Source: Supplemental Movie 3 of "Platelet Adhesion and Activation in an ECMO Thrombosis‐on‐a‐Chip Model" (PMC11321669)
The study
The authors perfuse fresh human whole blood from healthy donors through microfluidic channels (PDMS walls and roof, plastic sheet as base) that mimic shear rates and materials of ECMO (extracorporeal membrane oxygenation) tubing and connectors, and image platelets on the plastic by real-time confocal microscopy at 37 °C.

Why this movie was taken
It belongs to the tests of decelerating flow, where an expanding channel mimics blood leaving a narrow connector into wider tubing. Citrated blood flows over polycarbonate from the narrow, high-shear segment (left) into the 250 µm wide, 1000 s⁻¹ segment (right). The upstream shear rate is uncertain: the text says 5000 s⁻¹ (75 µm wide), the figure legend 3000 s⁻¹ (100 µm); the width in the frames fits 5000 better. Cyan is DiOC6(3), used to label platelets. Single panel; printed clock (min:s) runs 00:00 to 10:00. Scale bar 50 µm.

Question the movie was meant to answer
Where, when and in what form do platelets adhere before, at and after the expansion, and does what has adhered change over time?

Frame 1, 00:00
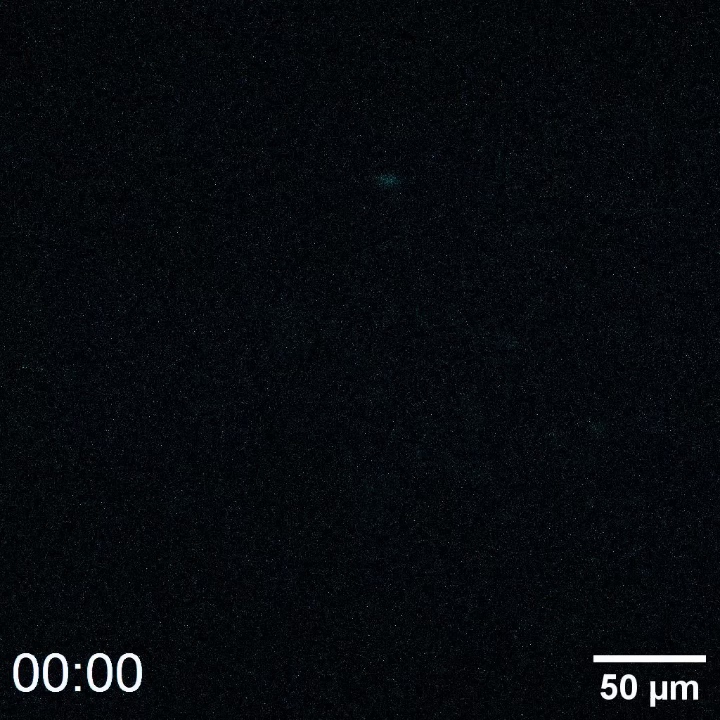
The system is whole blood meeting a foreign surface. Bare polycarbonate has no endothelium to keep platelets quiet. From other work, plasma proteins, notably fibrinogen and von Willebrand factor (VWF), adsorb to such plastics within seconds to minutes, and platelets bind this protein layer rather than the polymer. Red cells crowd the channel core and push platelets toward the wall. At high shear, platelet GPIb catches VWF through short-lived bonds, and integrin αIIbβ3 then secures firm adhesion and links platelets to one another. Citrate chelates calcium, so thrombin and fibrin formation should be largely suppressed, leaving mainly platelet adhesion and aggregation to observe, though low calcium may also weaken integrin bonds.

The experiment asks how the drop to 1000 s⁻¹ at the expansion alters this balance: slower flow gives platelets longer contact and less drag, while those arriving may have been primed by the high shear upstream.

At 00:00 no adherent platelets can be made out, but neither can the channel walls, only a broad faint haze. The plane is therefore probably well off the plastic, or labelled blood has not yet filled the field, and this frame cannot establish a bare surface. DiOC6(3) shows one faint, diffuse patch and a couple of barely detectable ones. The clearest is about 10 µm long, too large for a single in-focus platelet, so it is probably a passing or out-of-focus cell, perhaps a leukocyte, which this dye also stains (PMC8819951).

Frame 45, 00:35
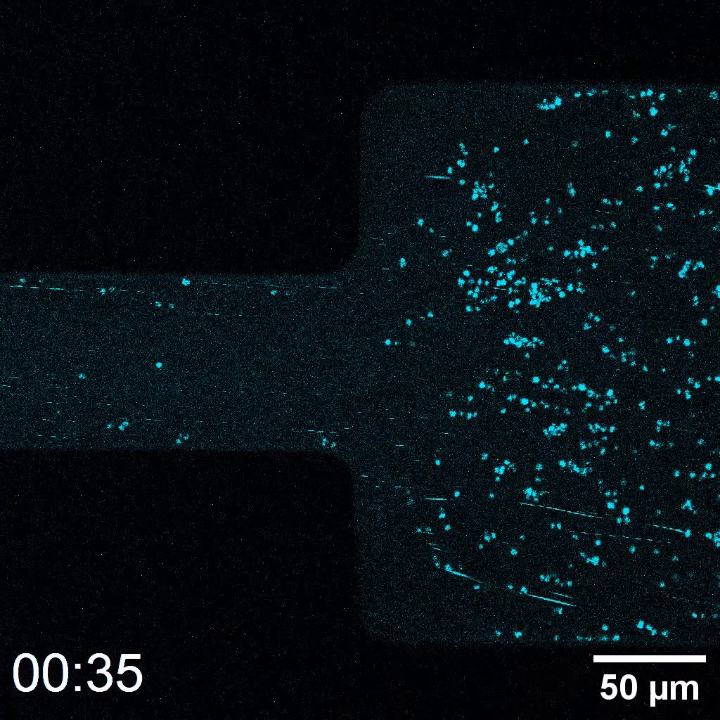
Platelets are sticking mainly just after the expansion, where the blood slows. By 00:05 dozens already hold the plastic there, singly and in small clusters; many keep their positions while neighbours fill in, mostly by 00:25. Clusters probably grow because bound platelets, through VWF or fibrinogen and αIIbβ3, catch others, although some may have arrived preformed. One upstream cluster has loosened into scattered platelets by 00:35, so some contacts are still weak.

The narrow segment holds only about twenty, mostly near its side walls, where shear is lower. Several persist from 00:05, so high drag probably limits capture more than it strips firmly bound cells. Adhesion becomes dense only about 45 µm past the step, probably once the jet has slowed and spread, as the diverging streaks of moving platelets suggest. The sparse corners probably receive few platelets.

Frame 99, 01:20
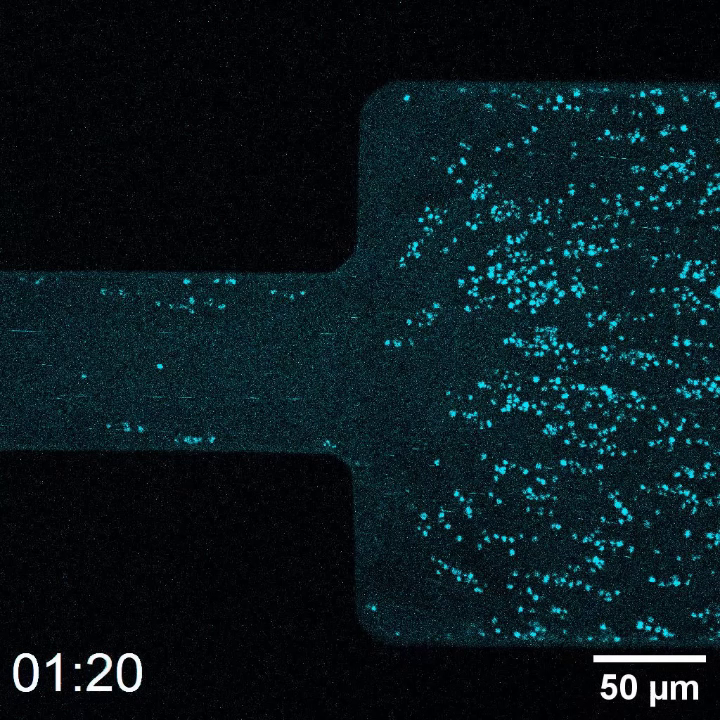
Platelets are now recruiting more platelets, mainly just downstream of those already bound. In the narrow segment, small side-wall groups at 00:35 stay anchored at their upstream ends and lengthen with the flow into short rows. Foremost platelets past the step gain downstream neighbours in the same way. A bound platelet probably slows passing cells, letting them settle in its wake through VWF or fibrinogen and αIIbβ3; short-range detachment and recapture could give the same pattern.

After the expansion, adhesion thickens steadily, without a burst, along flow-aligned bands. Most of the leading edge stays put, though new groups bind closer to the step, off the jet axis. Added platelets mostly remain individually distinguishable, suggesting sideways spread over plastic rather than tall thrombi, although one focal plane cannot show height.

Two isolated platelets in the middle of the narrow segment persist but recruit no obvious neighbours, supporting the idea that high shear limits capture more than it removes firmly bound cells.

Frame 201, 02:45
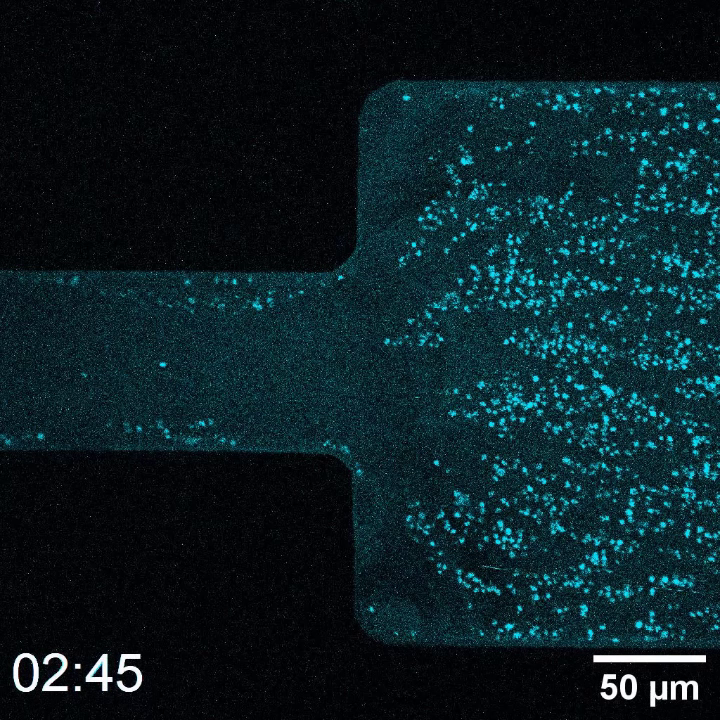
Platelets are still accumulating after the expansion, now filling gaps between the existing flow-aligned bands more than advancing toward the step. Capture is gradual: small groups near the front add neighbours, and sparse lanes on one side of the jet become populated, while the axis just past the step and the corners stay almost empty. Local flow and platelet delivery therefore probably still set where adhesion begins. The earliest dense patch has not become a brighter, solid mass, supporting sideways recruitment over tall thrombi. Dim, grainy signal appearing among bright platelets could be spreading cells, loosely held arrivals or platelets out of focus.

In the narrow segment, the side-wall rows lengthen and new platelets bind, while its middle remains nearly bare. Many earlier platelets there look fainter, but they dim together between about 01:30 and 02:00 without moving, while platelets past the step barely dim. The narrow segment has probably slipped slightly out of focus, so the fading is not good evidence of turnover. Both isolated mid-channel platelets are still in place, the fainter one dimmed like its neighbours. They still favour the view that high shear limits capture more than it removes firmly bound cells.

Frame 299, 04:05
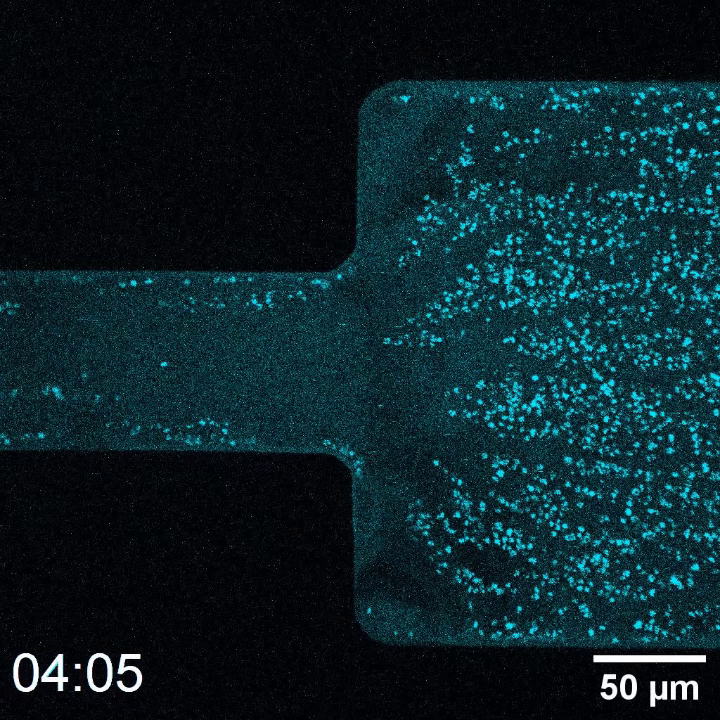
Platelets continue to bind steadily after the expansion, and the separate flow-aligned bands are merging as the lanes between them fill. Many bright platelets hold their positions while new ones settle alongside and downstream. The front hardly advances, and the jet axis just past the step stays nearly bare, so local flow probably still limits capture there.

One dim patch at the front brightens, lengthens and resolves by 03:35 into a row of distinct platelets. It was probably a loosely held or slightly out-of-focus group that then settled and spread along the plastic. Another front group becomes dimmer and grainier, so the edge may still be remodelling or losing cells.

In the narrow segment, a small group appears away from the side wall from about 03:35, and more platelets gather along the opposite wall near the step. High shear therefore slows capture but does not prevent it. Both isolated mid-channel platelets still hold without recruiting visible neighbours.

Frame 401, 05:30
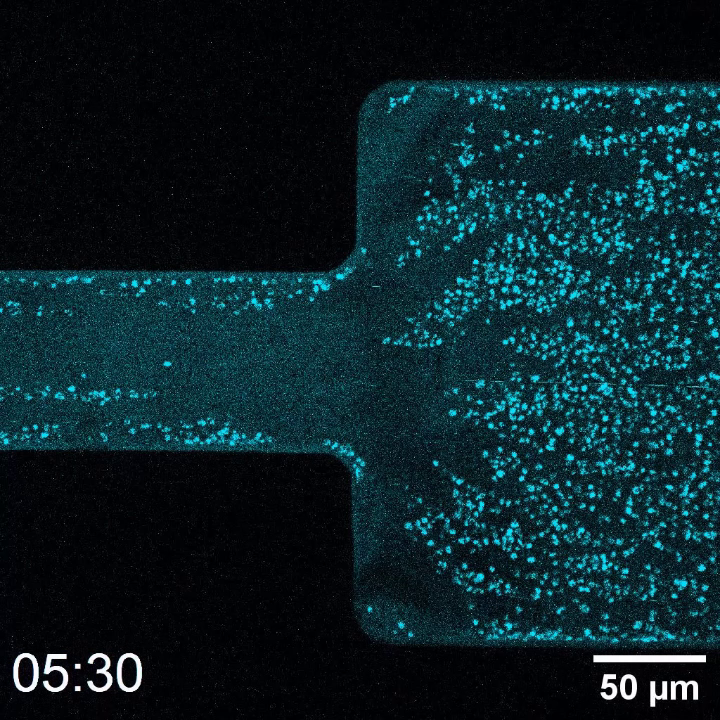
Platelets are now accumulating visibly in the high-shear narrow segment, still mainly as rows extending downstream from bound cells. The small group away from the side wall keeps its foremost platelets and gains a second cluster just downstream by 04:20, then becomes a row several times its original length by 05:00 and grows little after that; this spread over bare plastic is real growth. The side-wall groups also look fuller between 04:45 and 05:00, when a dim, grainy patch turns into a dense cluster of distinct platelets. Platelets bound in this segment since 01:20 brighten over the same period, so much of that sudden sharpening is probably focus returning to cells already there.

The two isolated mid-channel platelets still recruit no neighbours in their wakes. One bound cell is therefore not quickly sufficient at this shear; small groups probably offer more shelter and more adhesive surface.

After the expansion, platelets fill remaining gaps and line the side walls, but the front and the bare jet axis barely change. A few grainy patches near the front thin out while others appear, consistent with some local turnover. Coverage still spreads sideways, without an obvious large thrombus.

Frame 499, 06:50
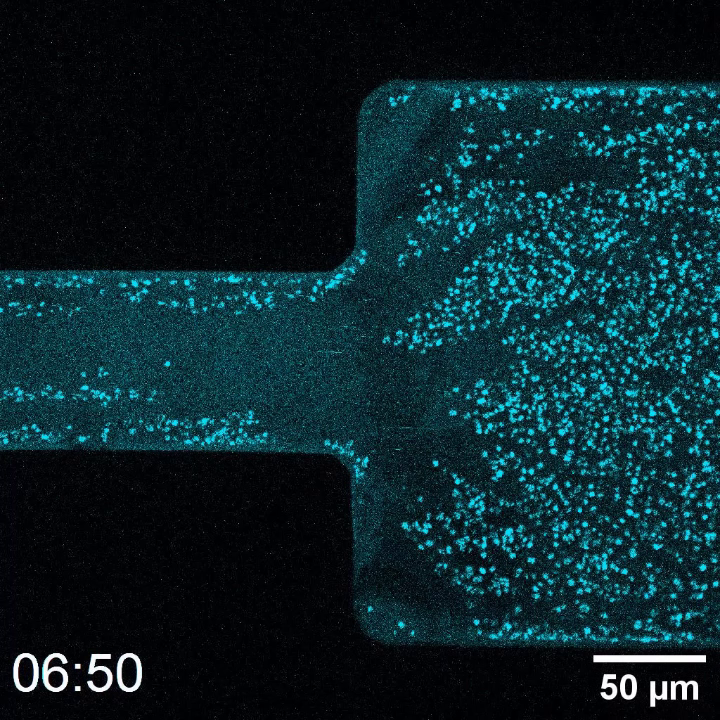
Platelets keep binding after the expansion, but mostly within territory they already hold, so this is consolidation rather than advance. The band flanking the jet axis gains cells gradually and becomes a closely packed mosaic in which most platelets remain distinguishable. This favours recruitment onto the remaining plastic over stacking, though one focal plane still cannot exclude shallow layers. The foremost cells barely move, the jet axis stays nearly bare, and narrow lanes between bands persist near the front. Merging is therefore incomplete there, probably because local flow continues to limit platelet delivery or capture.

In the narrow segment, the largest side-wall group thickens toward mid-channel, while the row away from the wall keeps its length. Shelter may now help capture beside groups as well as behind them. One of the two isolated mid-channel platelets, alone since the first minute, gains neighbours just downstream by about 06:30, a short new row. A single bound cell can thus seed recruitment at high shear, after minutes of delay. The other recruits none: it creeps almost 4 µm downstream relative to bound neighbours by 06:20, then starts back upstream. Movement against the flow rules out simple rolling; a stretched tether that the cell is shortening would explain it.

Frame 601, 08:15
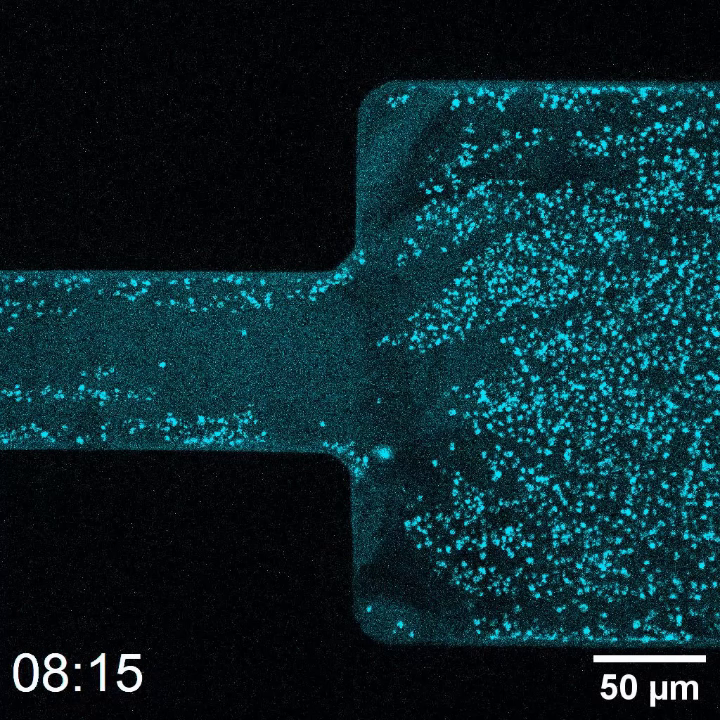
Platelet adhesion has slowed: after the expansion, cells still settle into small gaps, but the front, the nearly bare jet axis and the main lanes hardly change. The band flanking the jet takes on a finer grain, with small, dimmer spots between bright platelets. These could be new arrivals or cells flattening onto the plastic, though a slight focus change would look similar. Open plastic remains, so space alone is not limiting; local flow probably is.

In the narrow segment, established groups and the short row behind the once-isolated platelet barely grow. The platelet that had crept downstream is back within about 1 µm of its starting place by 07:20, still without recruits, so its anchor held. Another isolated platelet binds in mid-channel by about 07:05 and is still held at 08:15, so capture at high shear continues.

From 08:00 a bright, diffuse body, several platelets wide, travels down the narrow segment close to the bound platelets, at about 6 µm/s until 08:10. By 08:15 it has reached one corner of the step, averaging roughly 17 µm/s. Freely carried cells would cross the field in well under a second, so it is repeatedly gripping the surface. It is probably a leukocyte rolling on the platelets, since DiOC6(3) stains leukocytes too (PMC8819951), or a small, loosely held aggregate.

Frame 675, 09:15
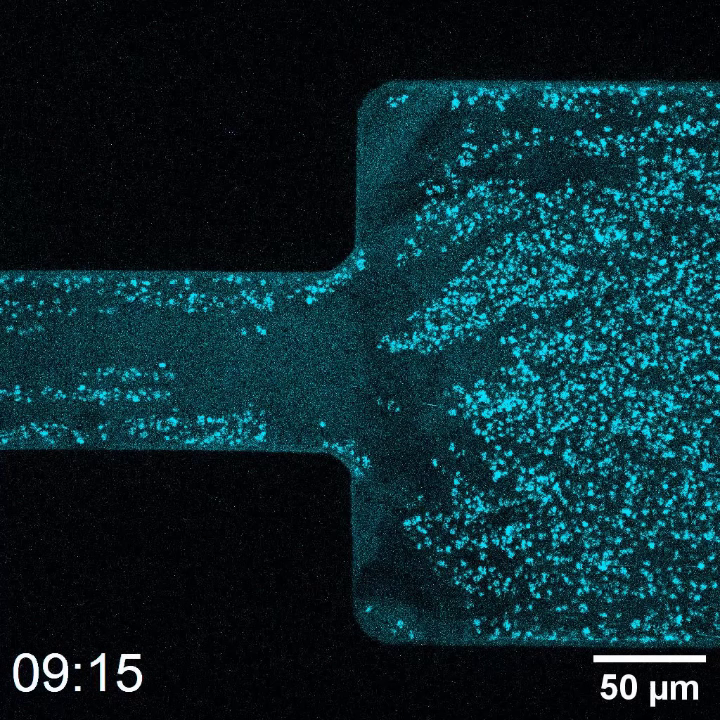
Platelet capture picks up again after the slow period. Little changes until about 08:50; by 09:05 platelets are denser both after the expansion and in the narrow segment, and they remain so at 09:15. Past the step, they thicken the tip of the band flanking the jet and pack gaps downstream, though the front barely advances. A brief change in flow or platelet delivery could explain such a widespread rise. Sharper focus does not: platelets already bound in the narrow segment do not brighten, and new cells appear on previously bare plastic.

In the narrow segment, the short row behind the once-isolated platelet lengthens between 08:55 and 09:10 until it reaches alongside the original solitary cell, which still has no cluster of its own. The mid-channel platelet that bound at about 07:05 gains a neighbour just downstream. A lone bound cell can therefore seed recruitment at high shear, although slowly and not every time.

The bright body leaves the corner by 08:20, so it was rolling through rather than settling.

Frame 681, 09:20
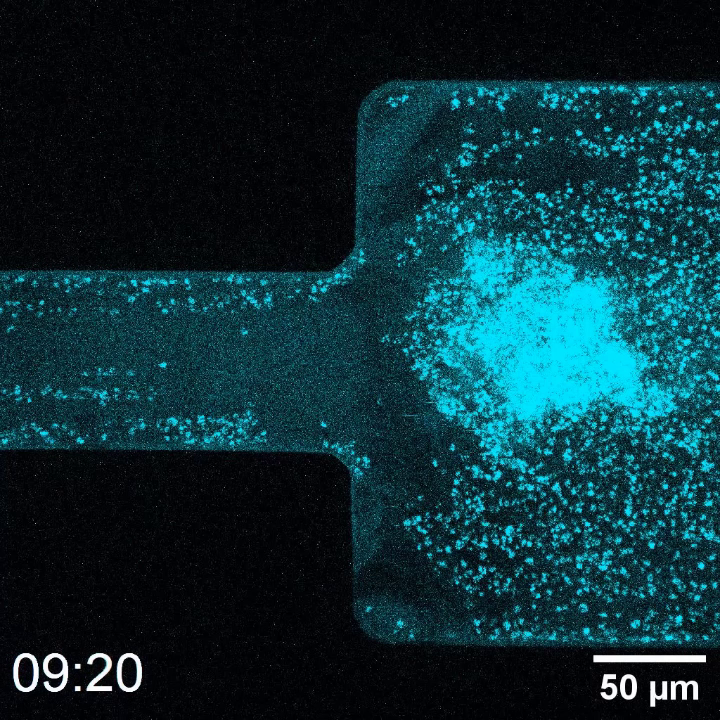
A large platelet-rich mass now sits just past the expansion, a sudden break from gradual capture. Within 5 s its densest part covers an area roughly 80 µm across, including much of the band flanking the jet. That is too fast for one-by-one recruitment, so it is probably an aggregate carried from upstream; its width, about that of the narrow segment, fits this. Alternatively, part of the platelet layer peeled off and bunched up. DiOC6(3) also stains leukocytes, so some may be included.

Platelets around the mass are rearranged: the band's tip thins, while grainy signal fills formerly open parts of the jet axis. In the narrow segment, about four in ten mid-channel platelets and three in ten near the side walls are no longer found where they were 5 s earlier, against about one in ten in the preceding steps. Carpet far from the jet axis is disturbed much less. Most surviving platelets dim only slightly, so defocus explains little of this. Losses upstream of the mass are what a large aggregate scraping through, or a flow surge, would produce, and they make a purely local collapse of the carpet less likely. One frame cannot show firm attachment.

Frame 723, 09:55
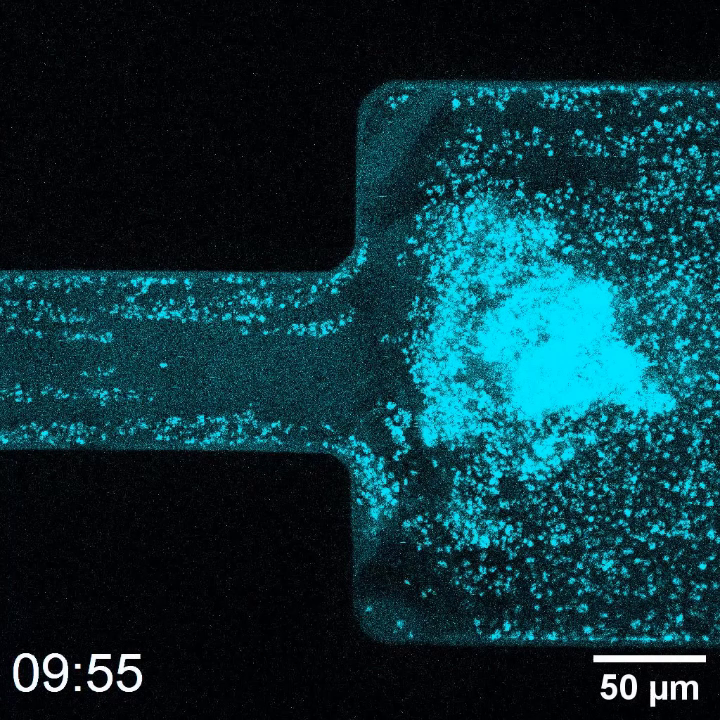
The large aggregate is now clearly anchored: its dense core keeps its place and outline for 35 s despite the flow, so it was not just passing. That does not settle whether it came from upstream or bunched up from the local layer. It now seems to act as an obstacle. Platelets pack its upstream side, quickly by 09:25 and then more gradually, into a dense crescent, while the front advances little toward the step. The mass probably slows and diverts the jet, lengthening platelet contact with the plastic, and activated cells may release ADP or thromboxane A2 that recruits others.

Between 09:40 and 09:50, clusters appear around one corner of the step and on nearly bare plastic beside it. In the narrow segment, new rows form along one side wall and extend to the step. This is too fast for the earlier gradual growth, suggesting small aggregates arriving or a brief flow disturbance. The original mid-channel platelet still holds without an obvious cluster. High-shear capture has thus not only recovered from the thinning at 09:20: by 09:40 the segment holds more platelets than just before the mass appeared, and their number keeps rising, so conditions for capture there have probably changed.

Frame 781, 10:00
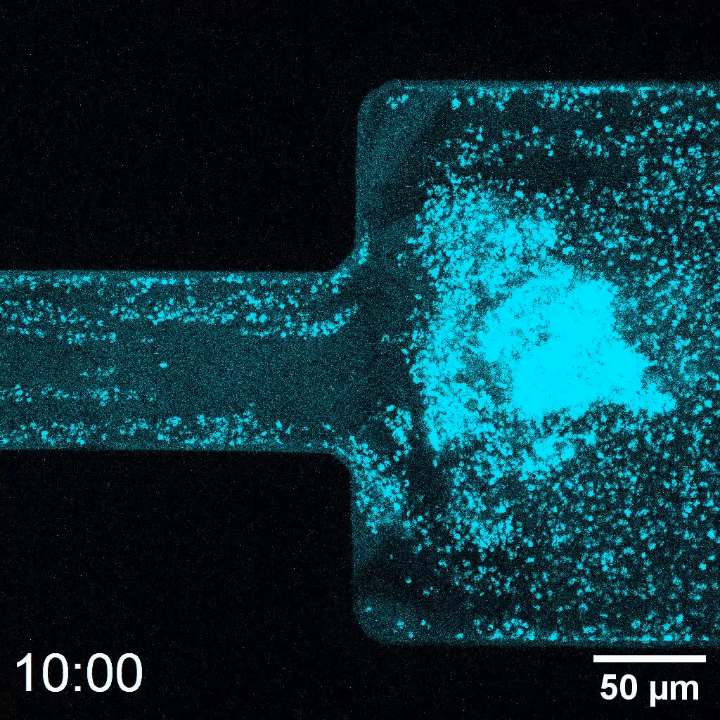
The anchored mass keeps gathering platelets around its upstream side, while its dense core holds its shape and position. The shoulder of the crescent away from the jet axis packs visibly in 5 s, but its central front barely advances. At the opposite end, the crescent's tip shifts slightly downstream and a nearly bare lane beside it becomes clearer, although the corner cluster next to that lane gains cells. The mass has probably diverted flow through this gap, locally limiting capture or dragging weakly held platelets away.

In the narrow segment, the row near the step thickens and lengthens, so high-shear capture continues. The original mid-channel platelet is still held without an obvious cluster.

Over ten minutes, adhesion thus began mainly after the deceleration and grew gradually as a platelet carpet, while sparser rows formed upstream. A large aggregate then abruptly reorganised the carpet. Its origin remains unresolved, and the system has not reached a steady state.

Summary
Whole blood at an uncoated plastic lays down platelets wherever delivery and contact time outweigh drag. Adsorbed VWF and fibrinogen, GPIb and αIIbβ3 probably mediate capture, as in other work, but the dye reports only platelets and some leukocytes, not these molecules. By 00:05 dozens of platelets held past the expansion, mostly from about 45 µm beyond the step. Until about 06:50 they grew into flow-aligned bands that filled in sideways, while the front and the jet axis hardly changed. In the narrow segment, sparser groups near the side walls lengthened downstream into rows, and a row away from the wall grew from 03:35 to 05:00. Some apparent fading there (after 01:30) and sharpening (by 05:00) was probably focus. From 08:00 to 08:15 a probable leukocyte rolled through. Growth had slowed, then platelets became denser in both segments around 09:05. At 09:20 a large platelet-rich mass appeared within 5 s past the expansion, rearranged the layer and coincided with loss of platelets upstream. It stayed anchored, and platelets packed its upstream side into a crescent by 10:00. Capture also rose beside the step and in the narrow segment, so no steady state was reached.

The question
The movie answers this partly. Where and when are clear: 00:35 and 02:45 show a dense population after the expansion, sparse side-wall groups before it, and little at the step. Form is clear for the gradual phase (06:50, 09:15): mostly distinguishable single platelets in bands and rows. Change over time is also clear: gradual filling, then an abrupt mass at 09:20 that persists to 10:00. Height, activation and the mass's origin are not shown. In the paper's straight-channel movie at 1000 s⁻¹, platelets were roughly ten times sparser in the first minute than past this expansion, so the final shear rate alone probably does not explain the early adhesion; but the plastic and donor may differ. The run cannot separate jet-shaped delivery from priming upstream, especially as the upstream shear is uncertain.

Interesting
1. Platelets became denser in both segments around 09:05, before the mass appeared. At 09:20 about four in ten mid-channel platelets upstream lost their places, which suggests that an aggregate or surge came through the narrow segment. In the paper's companion run with the wide segment upstream, large masses also land within one 5 s step, on nearly bare plastic, so there they must have been carried in. An upstream embolus is therefore my favoured origin here, though local peeling is not excluded. Test: record pressure and flow, image upstream at high speed, and take z-stacks.

2. After the mass lodged, rows beside one narrow-segment wall extended to the step and the nearly bare plastic by one corner filled. A downstream thrombus may change flow enough to promote capture upstream, or released ADP may help locally. I am moderately confident of the association only. Test: track streak speeds, place an inert obstacle, or block P2Y12.

3. Two platelets bound alone in the middle of the high-shear segment in the first half minute and both held for minutes. One seeded a row after about six minutes; the other never did, but crept almost 4 µm downstream by 06:20 and then drew back against the flow by 07:20. A contracting tether could do this, and chance, activation state or local delivery may set recruitment. This is a guess from two cells. Test: image αIIbβ3 activation and calcium in single bound platelets, with and without myosin inhibition.

